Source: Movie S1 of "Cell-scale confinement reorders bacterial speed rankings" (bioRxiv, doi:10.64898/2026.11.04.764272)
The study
The authors built a PDMS microfluidic device with parallel channels, 2 µm high and of eight widths, that fit in one field of view. They use it to compare how bacterial species with different motility systems move in open liquid and in tight spaces.

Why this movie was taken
It introduces the device and the label-free image processing. Unlabelled cells of Caballeronia insecticola, an insect symbiont with a polar bundle of flagella, are in medium with 0.4% methylcellulose, between the PDMS and a glass coverslip, under phase contrast at about 24 °C. Channel widths are printed at left, 0.80 to 3.00 µm from top to bottom. Three parts play in turn: original phase-contrast images; background-subtracted images with the static device in magenta and moving cells in green; the same with reconstructed trajectories in yellow. Real-time playback; clock at upper left, running 00:00 to 00:15 (seconds) and probably restarting with each part. Scale bar 20 µm. The paper does not explain the repeated marks between channels.

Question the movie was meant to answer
What can be seen and followed of cell movement in each channel width, in the original and in the processed images?

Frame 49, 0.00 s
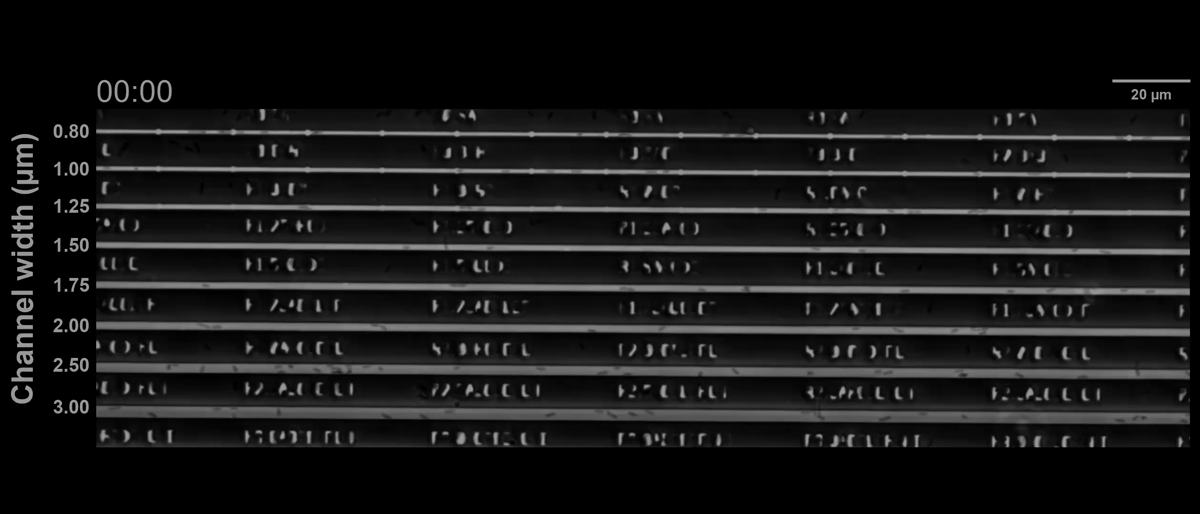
Caballeronia insecticola is a rod-shaped bacterium driven by a bundle of helical flagella at one pole, turned by ion-powered motors in the envelope. Cell body and bundle counter-rotate, and reversing the motors can turn pushing into pulling. In other work, this species can also wrap its bundle around its own body and advance like a screw, and it must pass a micrometre-scale constriction in its bean-bug host's gut to reach its symbiotic organ. The device probes that situation: channels 2 µm high narrow from 3.00 µm, where a rod has room to tilt or turn, to 0.80 µm, close to a cell's own diameter, where the walls crowd both body and flagella. Methylcellulose thickens the medium, adding drag.

Cells already occupy channels across the width range, appearing as dark rods against the bright fluid. In the 0.80 µm channel one lies lengthwise and nearly fills the gap, whereas in the 2.50 and 3.00 µm channels cells are more numerous and some lie oblique to the axis. The repeated marks between channels are probably moulded into the PDMS. Phase contrast does not resolve the flagella here, and one frame cannot tell swimmers from stuck cells or give swimming direction.

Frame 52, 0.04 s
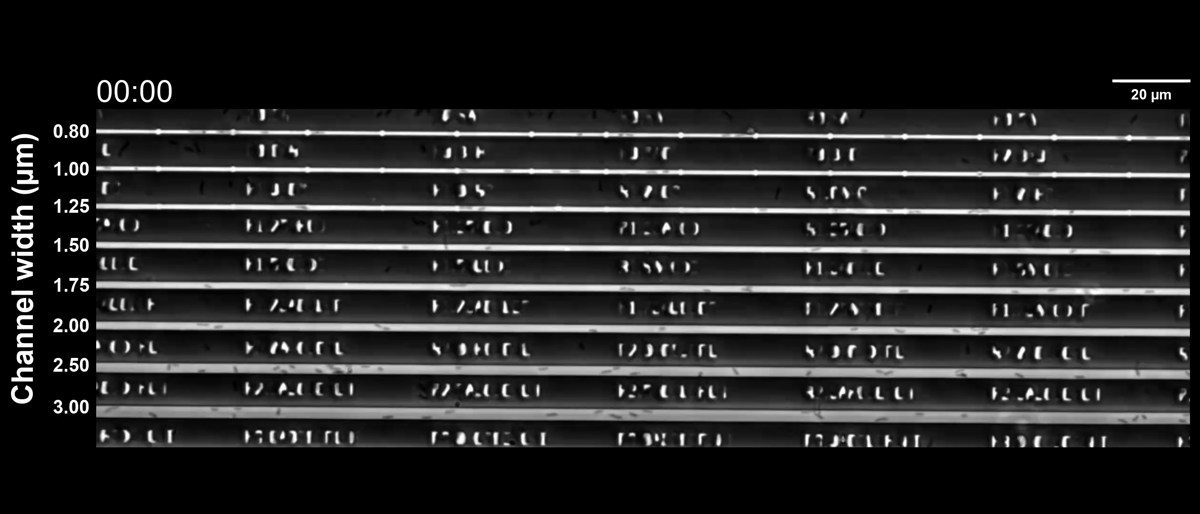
The cells have had time for only small displacements, and the clearest changes are in tilt. In the 2.50 µm channel, a rod that stood steeply across the gap now appears nearly lengthwise beside one wall, and in the 3.00 µm channel another turns from nearly lengthwise to oblique. Each has a neighbour that stays almost in place, so the shifts look cell-specific rather than flow carrying everything along. One possible cause is body wobble: the flagellar bundle's torque makes the body counter-rotate, and a rod not aligned with its rotation axis sweeps out a cone. A wall contact or motor reversal could also turn it, and with so few frames one cell could be mistaken for another.

In the 1.75 µm channel, a rod stays close to lengthwise and moves only slightly, as expected where there is less room to tilt. The overall brightening affects the printed labels too, so it is not a cell response. Swimming speed and direction cannot yet be read.

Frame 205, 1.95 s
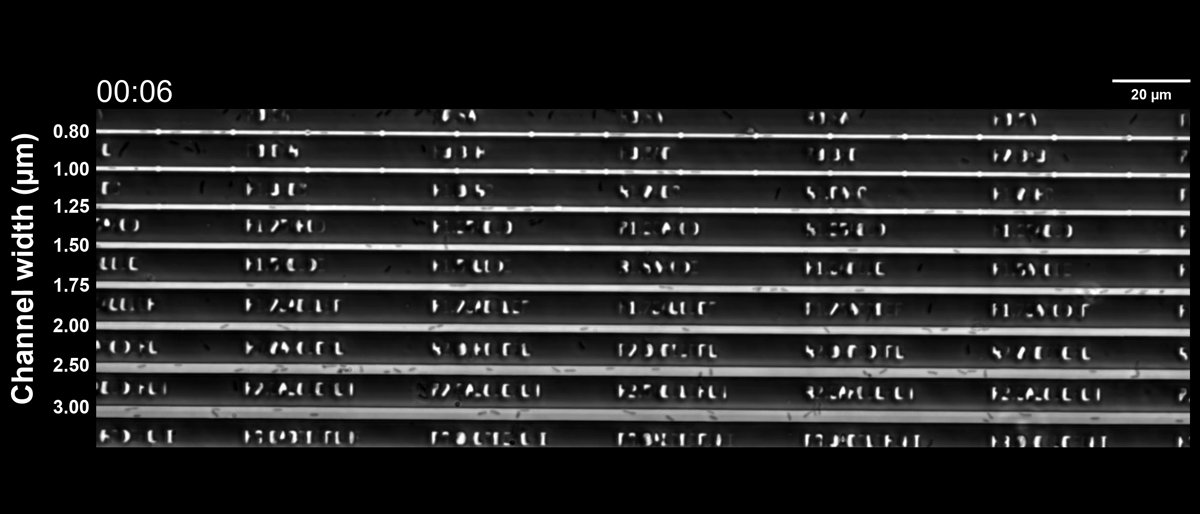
The bacteria are swimming along channels of every width, driven by their polar flagella. By the movie's clock about six seconds pass. In the 0.80 µm channel one cell runs about 23 µm at nearly 6 µm/s, then turns back at about 5 µm/s; in the 1.00 µm channel another travels about 20 µm. A host passage this narrow leaves no room for a U-turn [PMC12820085], so the turn-back is probably a motor reversal. Dark bodies between the channels stay put, ruling out stage drift; they may be cells trapped between PDMS and glass.

The 2 µm depth lets cells pass one another even where the walls are close. In the 1.25 µm channel a rod runs at about 15 µm/s past a slow pair. In the 1.00 µm channel a swimmer slides past a stuck body, and in the 0.80 µm channel a pale rod crosses a darker one without losing pace. Pale and dark rods probably lie at different heights.

Width still limits posture: rods stay almost lengthwise in the 1.25 µm channel, but some stand steeply in the 2.00 and 2.50 µm channels, as would follow from wobble, wall contact or reversal. A few dark bodies in the 0.80 µm channel do not move and may be jammed cells or blemishes.

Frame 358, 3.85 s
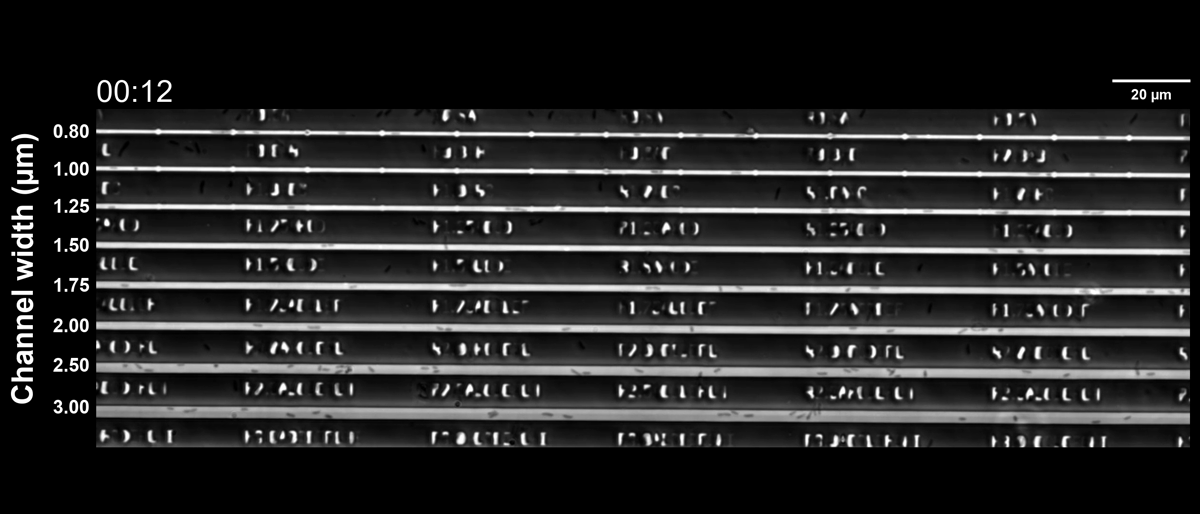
The bacteria keep redistributing along channels of every width by their own swimming. In the 1.00 µm channel, near 00:11, two cells meet head-on and pass, each continuing on its way; in the 0.80 µm channel the cell that had turned back waits about two seconds, reverses again and speeds up to about 6 µm/s. Opposite travel and separate stops within one channel do not fit a shared current.

In the 2.50 µm channel one rod runs about 50 µm at roughly 11 µm/s while its neighbours dawdle, and at 00:12 rods meet or overlap at different angles while another stands nearly straight across. In the 1.25 and 1.50 µm channels rods stay close to lengthwise, showing that the walls limit reorientation without blocking passage.

Cells pass beside one another in wide channels and probably above or below one another in the 2 µm depth of narrow ones, so even 0.80 µm is not strict single file. Fixed bodies between channels remain in place.

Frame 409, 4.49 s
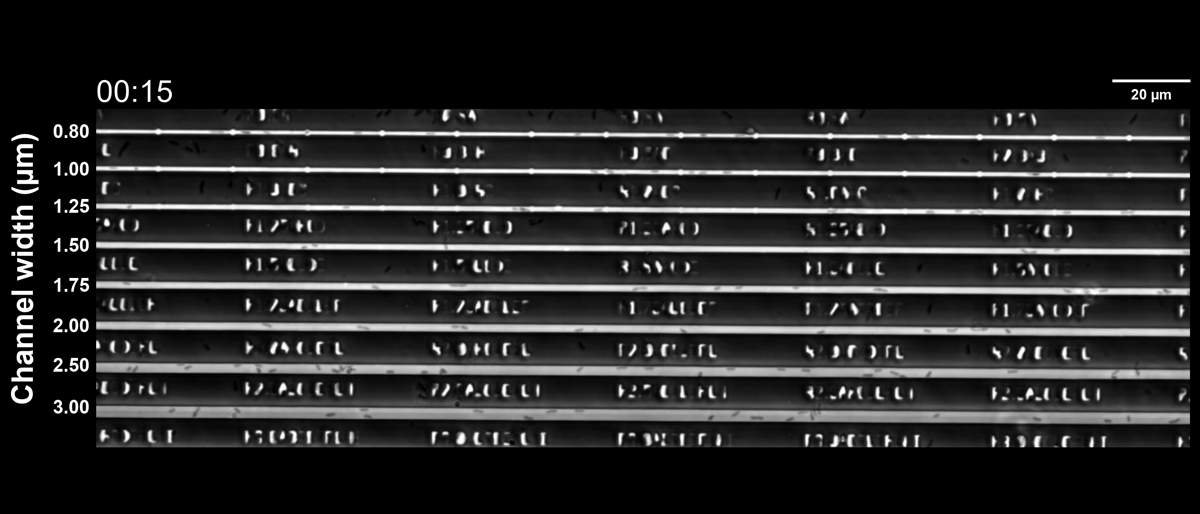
The bacteria are moving independently within single channels, which fits flagellar propulsion better than flow. Over about two clock seconds, two lengthwise rods that nearly overlap in the 1.25 µm channel separate in opposite directions at roughly 3 and 5 µm/s. One current cannot carry both ways. In the 1.50 µm channel a rod catches a slower one, overlaps it for nearly a second and comes out ahead at about 4 µm/s, while the slower cell keeps its own pace behind, so walls this close still let cells overtake. In the 1.75 µm channel rods also come together and overlap.

In the 2.50 µm channel, one steep rod holds its place and angle while neighbours change position. It is probably stuck to the wall or wedged at its edge, so not every steep posture noted earlier reflects wobble or turning.

The narrowest walls do not stop travel either: in the 0.80 µm channel one cell advances about 13 µm at some 6 µm/s, and in the 1.00 µm channel two close cells run the same way. Flagellar wrapping cannot be read.

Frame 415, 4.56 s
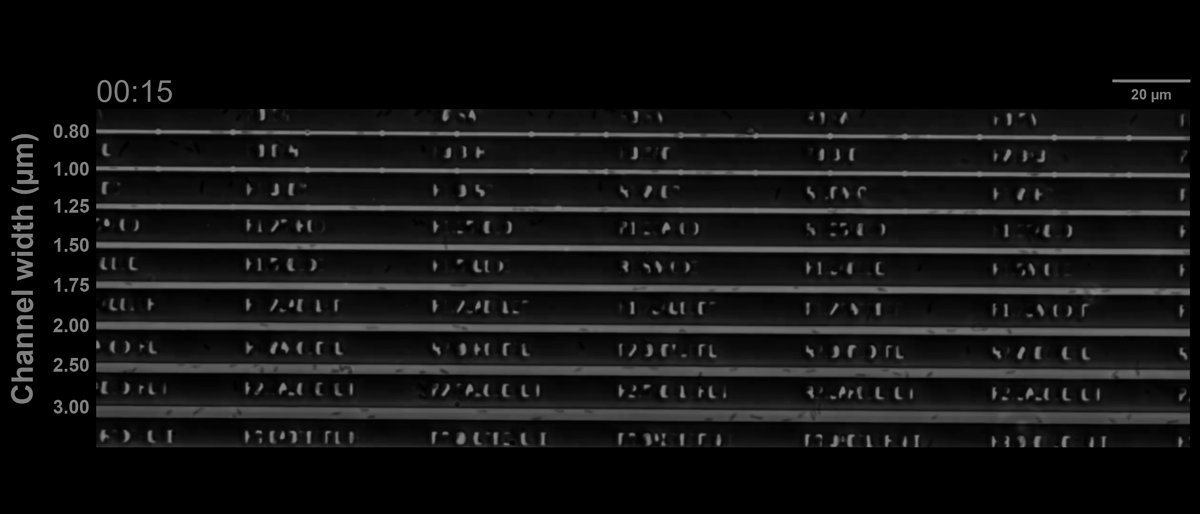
The bacteria carry on as before, each moving at its own pace, over about a quarter of a clock second, too brief for any new behaviour to show. The clock stays at 00:15, and the fastest shifts are about one body length. In the 3.00 µm channel, two neighbouring rods advance together along the axis by roughly 2 µm while a third moves less. In the 2.50 µm channel, an oblique rod stays nearly in place as lengthwise neighbours edge forward by 1–2 µm. Unequal steps within one channel fit separate flagellar motors better than uniform flow, although flow that is slower near the walls could also produce some of the difference.

In the 1.25 µm channel, the separated cells are still drawing apart, by about 0.7 µm one way and 1.6 µm the other, which flow in one direction cannot explain. The dimming also affects the printed labels, so it is a fade at the end of this sequence, not cells leaving or losing activity.

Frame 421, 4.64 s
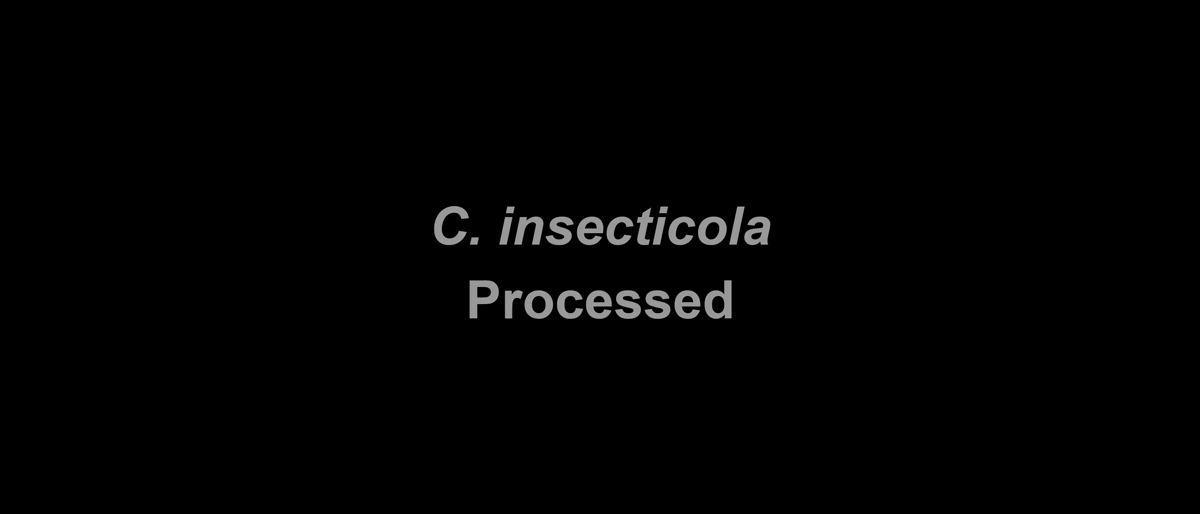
No bacterial behaviour can be read here: the phase-contrast sequence has faded out and a title card announces the processed images of the same species. The cells' disappearance says nothing about their motility.

The processed view should make the faint swimmers in the 0.80 and 1.00 µm channels easier to follow. Cells that stay put, such as the probably wedged steep rod in the 2.50 µm channel and the bodies between channels, should largely merge with the device. A missing moving-cell signal would therefore not prove that a channel is empty, because a jammed or paused cell could be subtracted too. The reverse error is also possible: if a cell rests for a long time and then leaves, the empty place can differ from the background and look like a cell. A moving signal alone would not separate flagellar swimming from drift; that still needs unequal or opposite movements within one channel.

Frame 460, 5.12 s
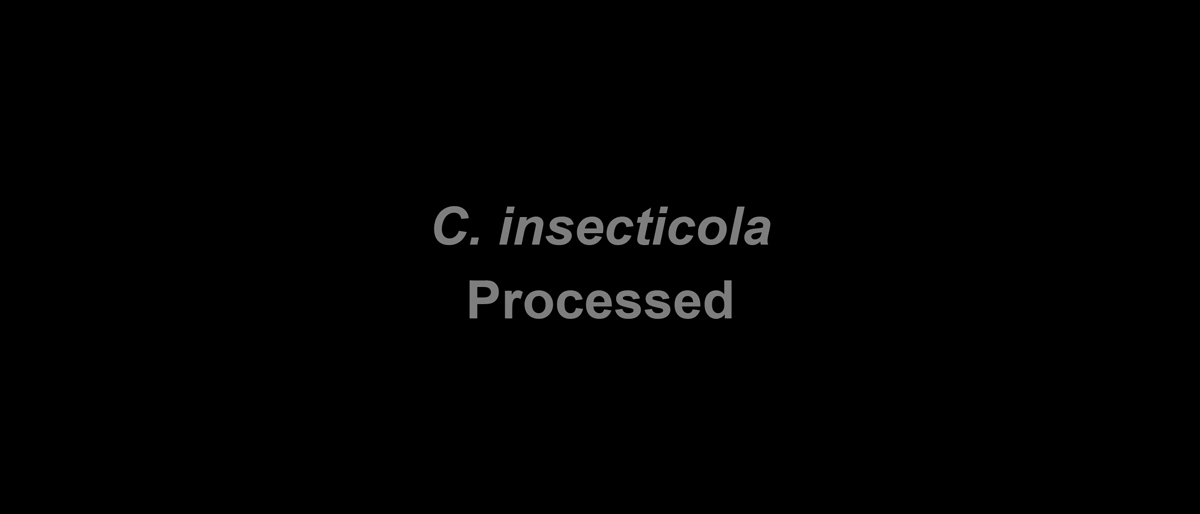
The bacteria are still out of view behind the title card, so this interval shows nothing about their swimming. The card brightens and then dims, which probably means the background-subtracted sequence is about to start.

If that sequence replays the same recording, as its restarting clock would suggest, any difference from the phase-contrast part will come from the processing and not from a change in the cells. In that case, it would be a second look at the same swimmers, useful for following individuals through the opposite movements in the 1.25 µm channel and the contacts in the narrowest ones, but not independent evidence for them.

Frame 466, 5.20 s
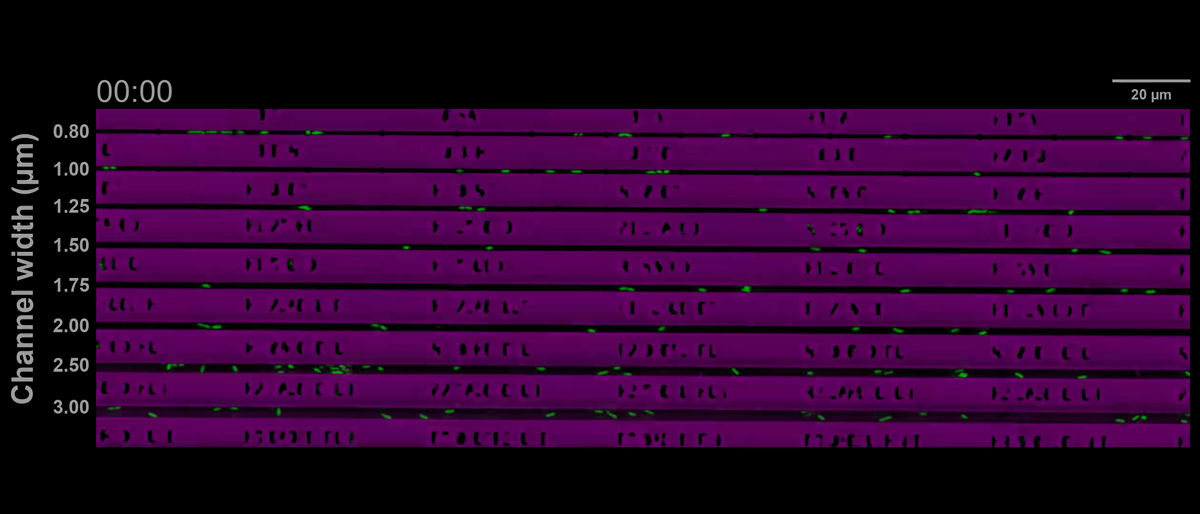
The bacteria occupy all eight channel widths. Background subtraction makes the lengthwise cells in the 0.80 and 1.00 µm channels, faint in phase contrast, stand out, and their arrangement matches the opening of the phase-contrast part. This is a single view at clock 00:00, so it gives no speed or direction.

In the 0.80 µm channel several bodies lie almost end to end and some overlap, as pale and dark rods at different heights did in phase contrast. The row is therefore a crowd in a tight space and not necessarily a single-file queue. Some of its signal has no dark body beneath it in the matching phase-contrast view, so a simple count would give too many cells. In the 2.50 and 3.00 µm channels, by contrast, rods lie at varied angles, some near either wall, and a dense group gathers in the 2.50 µm channel.

The marks between channels fall mostly in the static layer, fitting moulded features, though trapped, immobile cells would look the same.

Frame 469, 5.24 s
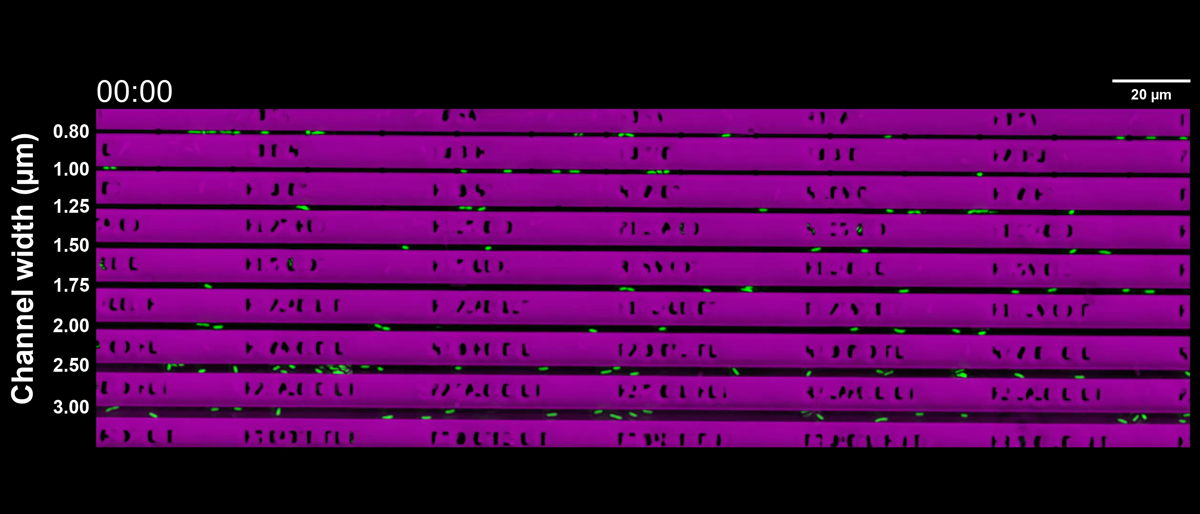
The bacteria make mostly sub-micrometre moves in this fraction of a second, and they do not all move alike. Toward the left end of the device, a cell in the 1.75 µm channel edges along the axis and tilts slightly, while one in the 2.00 µm channel swings by about 12° from oblique to nearly lengthwise. Both fit a rod wobbling as its flagella turn, or glancing off a wall, where there is still room to pivot.

Nearby, most of the end-to-end bodies in the 0.80 µm channel hold their places. So does a pair of spots in the 1.00 µm channel, but phase contrast shows one almost motionless body there, so the spots are probably its two incompletely subtracted ends. Farther along the 1.00 µm channel other cells advance by 1 µm or more.

The moving-cell signal also appears on a fixed mark between channels, so it can include flicker and residue of static bodies; movement has to be judged from a change of place. The general brightening is a fade-in, not a cell response.

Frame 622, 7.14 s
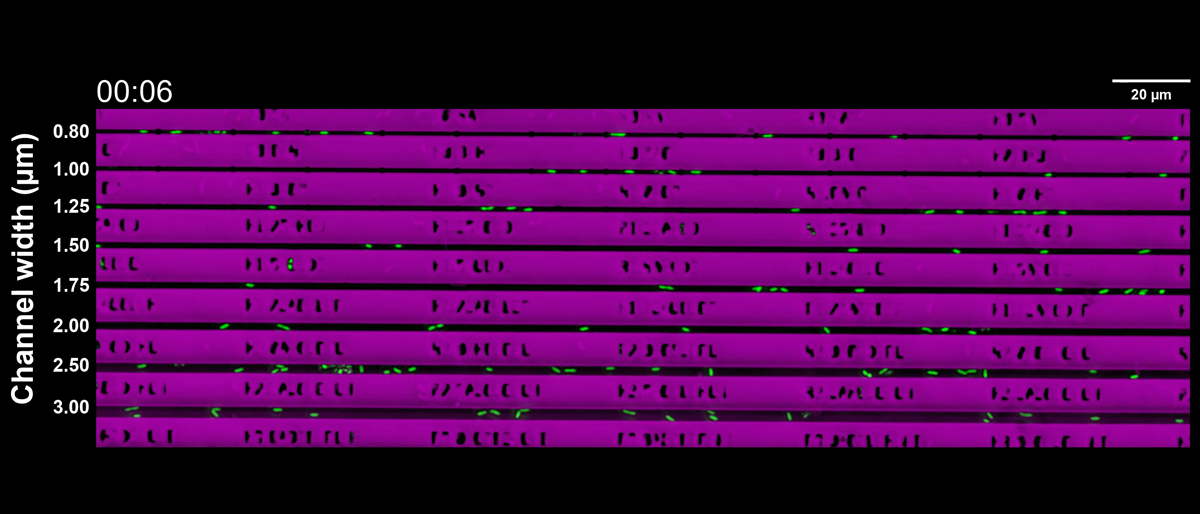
The bacteria swim, turn back and pass one another even where the walls nearly touch them. In the 0.80 µm channel the end-to-end group disperses from the first second or two: two cells cross the others and leave one way, a third leaves the other way, each ending roughly 10 µm out, while a slow core stays. It was therefore not a blocked queue, and no single current explains it. Another cell there runs 23 µm and turns back.

The fastest cell is in the 1.25 µm channel: it covers over 50 µm in less than four seconds, about 15 µm/s, and slips past a slow pair side by side. In the 1.50 µm channel a cell travels steadily at about 1.5 µm/s while another follows faster. In the 1.75 µm channel one cell runs forward, backs up more slowly for three seconds, then goes forward again, probably as its motors switch between pushing and pulling. In the 2.00 µm channel a long rod meets one that has just turned back toward it, and they pass side by side.

In the 2.50 µm channel free rods come and go around a dense, shifting cluster that stays put; phase contrast shows a fixed dark body there with other cells moving beside it. The flickering mark between channels pulses without travelling.

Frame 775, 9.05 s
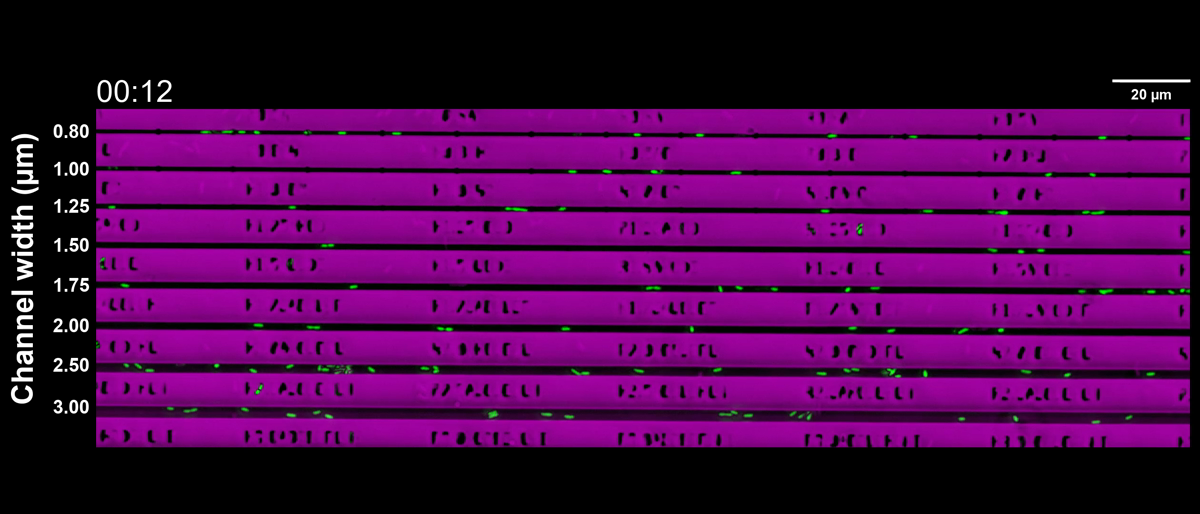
The bacteria alternate between runs and short stops, each on its own schedule. In the 1.50 µm channel the leading cell keeps a steady 1.7 µm/s, while its follower stalls for more than a second, slipping back slightly, and then closes the gap at nearly 4 µm/s, until the two almost touch. In the 1.75 µm channel a cell runs the other way at up to about 6 µm/s, halts for roughly a second while turning oblique, then resumes in the same direction. Such stops could be two quick motor switches, flagellar rearrangement or wall contact; nothing here resolves the flagella.

In the 2.00 µm channel a slower rod advances unevenly while its tilt flips back and forth, which strengthens the body-wobble reading. In the 0.80 µm channel a cell that had left the group turns back, returns and slides past the slow core, so cells bunch there without blocking each other. One signal in that group never moves, and phase contrast shows clear fluid at that spot, so it is a leftover of the subtraction and not a jammed cell. In the 2.50 µm channel a rod runs about 50 µm at roughly 11 µm/s, and the dense cluster stays anchored as free rods pass.

